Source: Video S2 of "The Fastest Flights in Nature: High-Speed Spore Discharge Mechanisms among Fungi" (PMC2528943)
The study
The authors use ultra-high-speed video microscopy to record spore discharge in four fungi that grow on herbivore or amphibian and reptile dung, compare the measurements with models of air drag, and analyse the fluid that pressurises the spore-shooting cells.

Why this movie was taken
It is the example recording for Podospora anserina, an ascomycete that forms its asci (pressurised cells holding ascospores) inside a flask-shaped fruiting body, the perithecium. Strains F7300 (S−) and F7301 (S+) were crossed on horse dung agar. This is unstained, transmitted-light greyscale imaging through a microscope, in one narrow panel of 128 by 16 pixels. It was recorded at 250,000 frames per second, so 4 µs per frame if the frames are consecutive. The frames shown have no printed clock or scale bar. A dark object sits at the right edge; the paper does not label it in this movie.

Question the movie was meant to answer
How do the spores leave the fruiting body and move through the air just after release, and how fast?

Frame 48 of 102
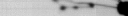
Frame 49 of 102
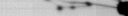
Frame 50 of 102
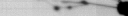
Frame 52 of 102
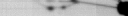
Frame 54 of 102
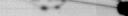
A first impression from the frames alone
The leader is suddenly deflected along the direction of its link, as if a slack tether snapped taut. Seen: the leader flies almost straight at about 18 sheet pixels per frame through frame 54. It then reaches about 23 pixels per frame and starts a steady sideways drift of about 3 pixels per frame by frames 58-64. The added velocity points roughly 30° off the forward axis. At frame 54 the faint line from the leader to where the fourth body left points in nearly the same direction. A spore outside the ascus cannot gain speed without a force (established). The match in timing and direction is stronger evidence for towing by the fourth body than the speed gain alone. Inference: the link stays slack through the overtake and then transfers momentum within tens of microseconds, which could keep the spores together in flight.

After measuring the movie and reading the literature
A fast fungal spore may tow its sister
In the one recorded shot of a dung fungus, a spore already free in the air speeds up by about a quarter and bends its path over some 40 millionths of a second, probably because a thread links it to a faster sister spore that has just overtaken it, although that sister is out of view and the pull itself was not seen.

Podospora anserina fires four ascospores tied in a row. The question was whether, in this single recorded shot, a spore already in the air is jerked along by a faster sister.

Two limits come first. The decisive test, the fourth spore slowing as the leader gains, cannot be run because that spore leaves the frame at 48. And the one internal repeat I could try failed: the second spore accelerates at about 25 degrees in frames 55-60, while its own visible link swings through quite different angles. Simple link-by-link towing therefore does not explain the whole chain.

The leader's motion is nevertheless real, in 1 of 1 events. It slows to 3.07 pixels per frame at frame 52, climbs to about 3.9 by frame 60 and reverses its sideways drift. The change holds at 5 of 5 thresholds, exceeds tracking error several-fold, and is absent from the fruiting-body edge and a drifting droplet. Drag is far too small. A force acted on it outside the ascus.

The likeliest source is the line running forward from the leader toward the departed fourth spore, which overtook it at more than twice its speed. Over frames 52-60, 0.94 pixels per frame is gained along the line and 0.26 across; in 57-60 the split is 0.33 and 0.05. But the acceleration lies within 10 degrees of the line in only 4 of 11 frames. A backward pull from the second spore could account for the earlier mismatch, but many other line angles pass that same test, so I treat it as illustration, not evidence.

The picture of a slack tether snapping taut is not supported. The line is already straight by frame 49, sideways acceleration begins at about 47.5-50, forward acceleration at 52-53, and both follow a ramp rather than a kink. A thread that stretches and thins fits better, whether appendage or sap ligament. Stretching itself is inferred, since its far end is out of view.

The source paper says the spores are harnessed by appendages and fly as one projectile. Its Figure 1b appears to be this shot at about frame 44, before the deflection; its table and trajectory figure treat the projectile as one body. It does not report overtaking or a spore gaining speed in flight, and ten searches found no such report, though older books were out of reach.

What is new is therefore modest: one measured in-flight speed gain and deflection, with a probable but unproven pull. A taller field of view keeping all four spores would settle it.

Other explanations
1. Pull shared among several threads or a sap film not resolved here, acting on leader and body 2 together (about 20%). For: both accelerate at about 25° in frames 57-59, and body 2's motion is unexplained by its visible link. Against: body 2 begins later (frames 52-54) and the leader's own line is nearly parallel then.
2. Liquid sap ligament versus mucilaginous appendage as the thread (about 50:50; compatible with towing). The trailing strand beads into droplets in frames 70-80; the force needed, ~0.5-1.2 µN with assumed size and density, is near the capillary tension of a few-µm thread (my estimate). The paper describes appendages and sap.
3. Stiff slack tether snapping (about 5%). Against: ramp, straight line from frame 49.
4. Body 1, hit by the jet (1.1 to 4.8 px/frame, frames 45-51), drives the leader through body 2 (about 8%). A trailing thread cannot pull forward, and body 2 is no faster than the leader until frame 56; body 2 could contribute after 57 as it closes up.
5. Air flow (about 3%). Drag from a several px/frame wind would be of order 0.01-0.02 px/frame^2, about a tenth of what is seen (scaled). Jet contact: leader is off the jet line.
6. Shape change, defocus, shake, seams (<3%). Out-of-plane motion may bias angles.

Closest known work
PMC2528943 (opened) is nearest: same movie, reports the links and group flight; new here is the leader's measured in-flight speed gain and deflection after being overtaken. PMC4959704, shooting mechanisms review (opened by keyword): repeats P. anserina speed and acceleration; no passage found on linked spores exchanging momentum. PMC7565071, Sordariales revision (opened by keyword, no match): only its abstract mentions mucilaginous appendages. PMC9303868 (abstract, a check, not opened): ascospores carrying algae. PMC2612744 and PMC9039801 (search hits, checks, not opened): other spore discharge. Older mycology books on multi-spored projectiles were not reachable, so an earlier qualitative account is possible.

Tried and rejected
Kink model for velocity: worse than a ramp. Outline, shake, drift: rejected. Column-wise line angle: too noisy in frames 50-54, replaced by rays, whose automatic maximum also failed at frames 53-54. Two-force solution: consistent but permissive, demoted from support to illustration. Body 2 as an internal repeat of link-aligned towing: failed, direction does not follow its link. Extrapolating body 4 in a straight line gives line angles 0-5° steeper than measured (3° shallower to 0° at 50-51 only within error), so it neither proves nor excludes a slowdown. Body 4 slowdown: off frame. Other movies: no comparable event.

